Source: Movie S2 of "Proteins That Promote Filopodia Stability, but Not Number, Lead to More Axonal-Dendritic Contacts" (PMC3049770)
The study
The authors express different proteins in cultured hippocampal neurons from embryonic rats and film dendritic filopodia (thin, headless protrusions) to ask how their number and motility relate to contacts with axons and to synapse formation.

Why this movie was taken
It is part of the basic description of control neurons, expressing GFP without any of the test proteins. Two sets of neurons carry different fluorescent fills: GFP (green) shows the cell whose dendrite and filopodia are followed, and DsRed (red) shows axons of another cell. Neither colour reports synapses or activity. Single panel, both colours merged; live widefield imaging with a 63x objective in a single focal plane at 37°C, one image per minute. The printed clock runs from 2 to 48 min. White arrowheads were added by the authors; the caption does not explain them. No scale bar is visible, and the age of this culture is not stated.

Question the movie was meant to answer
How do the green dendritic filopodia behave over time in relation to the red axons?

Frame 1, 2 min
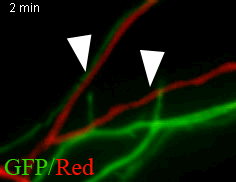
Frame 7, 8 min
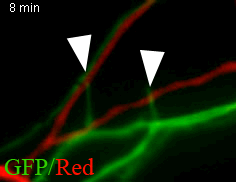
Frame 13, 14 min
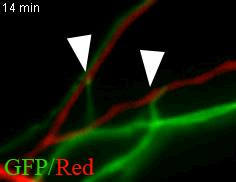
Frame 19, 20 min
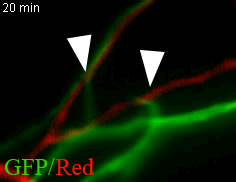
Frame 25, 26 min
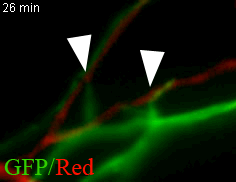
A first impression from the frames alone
DsRed material joins the filopodium tip during withdrawal and is present again at a later withdrawal. Seen: as the filopodium shortens (9-12 min), DsRed lies on its tip outside the axon outline, and the shaft carries none. At 16 min DsRed is again over the tip as it slips back. Inference: the tip may pull out an axonal membrane tether, or the axon may send its own fine protrusion to the tip. Either would mean that a filopodium scored as detached can still be linked to its partner, or that the axon takes part in the search. A channel offset is less likely, because the equally bright shaft is not doubled.

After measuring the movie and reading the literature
Axon label reaches onto one filopodium's tip
On one of two dendritic fingers measured, a fine strand of a touched axon's red label overlapped the finger's tip in two episodes, and in one of them it spanned most of the gap while the finger drew back, so that contact may not have been fully broken.

A dendritic filopodium in this control movie touches a red axon, draws back and returns. The first reader saw red label on its tip. The red channel alone confirms it: a fine strand leaves the axon where the filopodium meets it, in frames 8-11 and 15-17, with a smaller nub in 3-5. Red area beyond the axon rises from 0 in frame 7 to 3, 18, 23 and 30 pixels in frames 8-11, returns to 0 in frame 12, then 10, 22 and 24 in frames 15-17. As the green tip withdraws and re-extends in frames 9-11, the far end of the red goes with it. In frame 10 red spans most of a gap where green is near background.

It is not an obvious artefact. Brighter GFP on the same shaft gives almost no red. Faint bleed on the bright dendrite registers within about a pixel vertically. The tip carried no such red before its first contact.

The best reading is a thin axonal protrusion overlapping the tip. Movement with the tip favours a pulled tether; overlap with several pixels of shaft, and its presence when the tip has scarcely left the axon, favour an axonal filopodium. Nothing here decides, and adhesion is untested: there is no membrane label and only one image a minute.

The counts are small and several measurements go against generality. One of two filopodia shows the strand, and the gap is spanned in one withdrawal only. Of this tip's clear withdrawals after contact, one of three carries red, or one of two in focus. In frames 28-47 no frame has more than one red pixel. The right-hand filopodium has only 0-7 pixels hugging the axon edge in frames 8-28, after a poorer fit had given up to 23. In Movie S1, two of two withdrawn tips carry no excess red. S3 and S4 cannot test it; S5 and S6 were not inspected.

The passages read in the source paper treat contacts as transient or stable and mention axon-led contact only for growth cones. Figures 2, 3, 4 and S1 do not show it; Figure S2, cited with this movie, was unavailable. Presynaptic filopodia making brief contacts are now described (PMC13715708). What remains is one event in which a contact that looks broken in the dendritic label probably was not. It cautions about scoring detachment from one colour, and does not measure how often that matters.

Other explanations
1) Passively pulled axonal tether. For: red end follows the tip in frames 9-11. Against: red overlaps several pixels of shaft, and is present in frames 8 and 15-17 with little withdrawal. About 0.35 (part of the 0.85 above).
2) Detached or engulfed axon fragment. For: in frames 10-11 the red maximum is separated from the axon by a dip. Against: weak red persists in the gap, and none is left outside the axon in frame 12 when contact is restored. About 0.07.
3) Independent axonal filopodium or another DsRed process overlapping in projection. For: single-plane widefield. Against: present only at this tip and moves with it. About 0.05.
4) GFP bleed-through. Against: brighter shaft has red 0-8. S3 shows what bleed looks like. Below 0.02.
5) Channel shift or time lag. Against: dendrite bleed registers within about 1 px vertically, and a DsRed-free filopodium gives no red at any lag. Below 0.02.

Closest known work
PMC13715708 (opened): presynaptic boutons of hippocampal neurons in culture and in slices extend transient filopodia that make brief contacts with postsynaptic structures (kinapses). Same: a thin axonal protrusion touching a postsynaptic partner. Differs: evoked by activity, axon membrane labelled, mature boutons. Left as new, in the passages read: an axonal strand whose end follows a withdrawing dendritic filopodium, in one event.
Listings only, not opened: PMC9895827 and PMC5895750 (spinules, invaginating projections), PMC7067798 (axonal filopodia in fly brain), PMC3197663 (live pre- and postsynaptic imaging).
Seven searches of titles and abstracts found no closer match; that is weak evidence of absence.

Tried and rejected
Rejected as causes: GFP bleed-through, misregistration, duplicate frames; colour-subsampling is unlikely because the file looks like 15-bit colour (inference). Replaced: an automatic tip tracker that included the axon, a stiff axon fit on the right-hand filopodium (replaced by 42), and a whole-region S1 count confounded by arrowheads and a local axon swelling in S1 frames 39-40 (replaced by tip-only values in 42). Rejected as claims: that every withdrawal carries red, and that the effect is general.

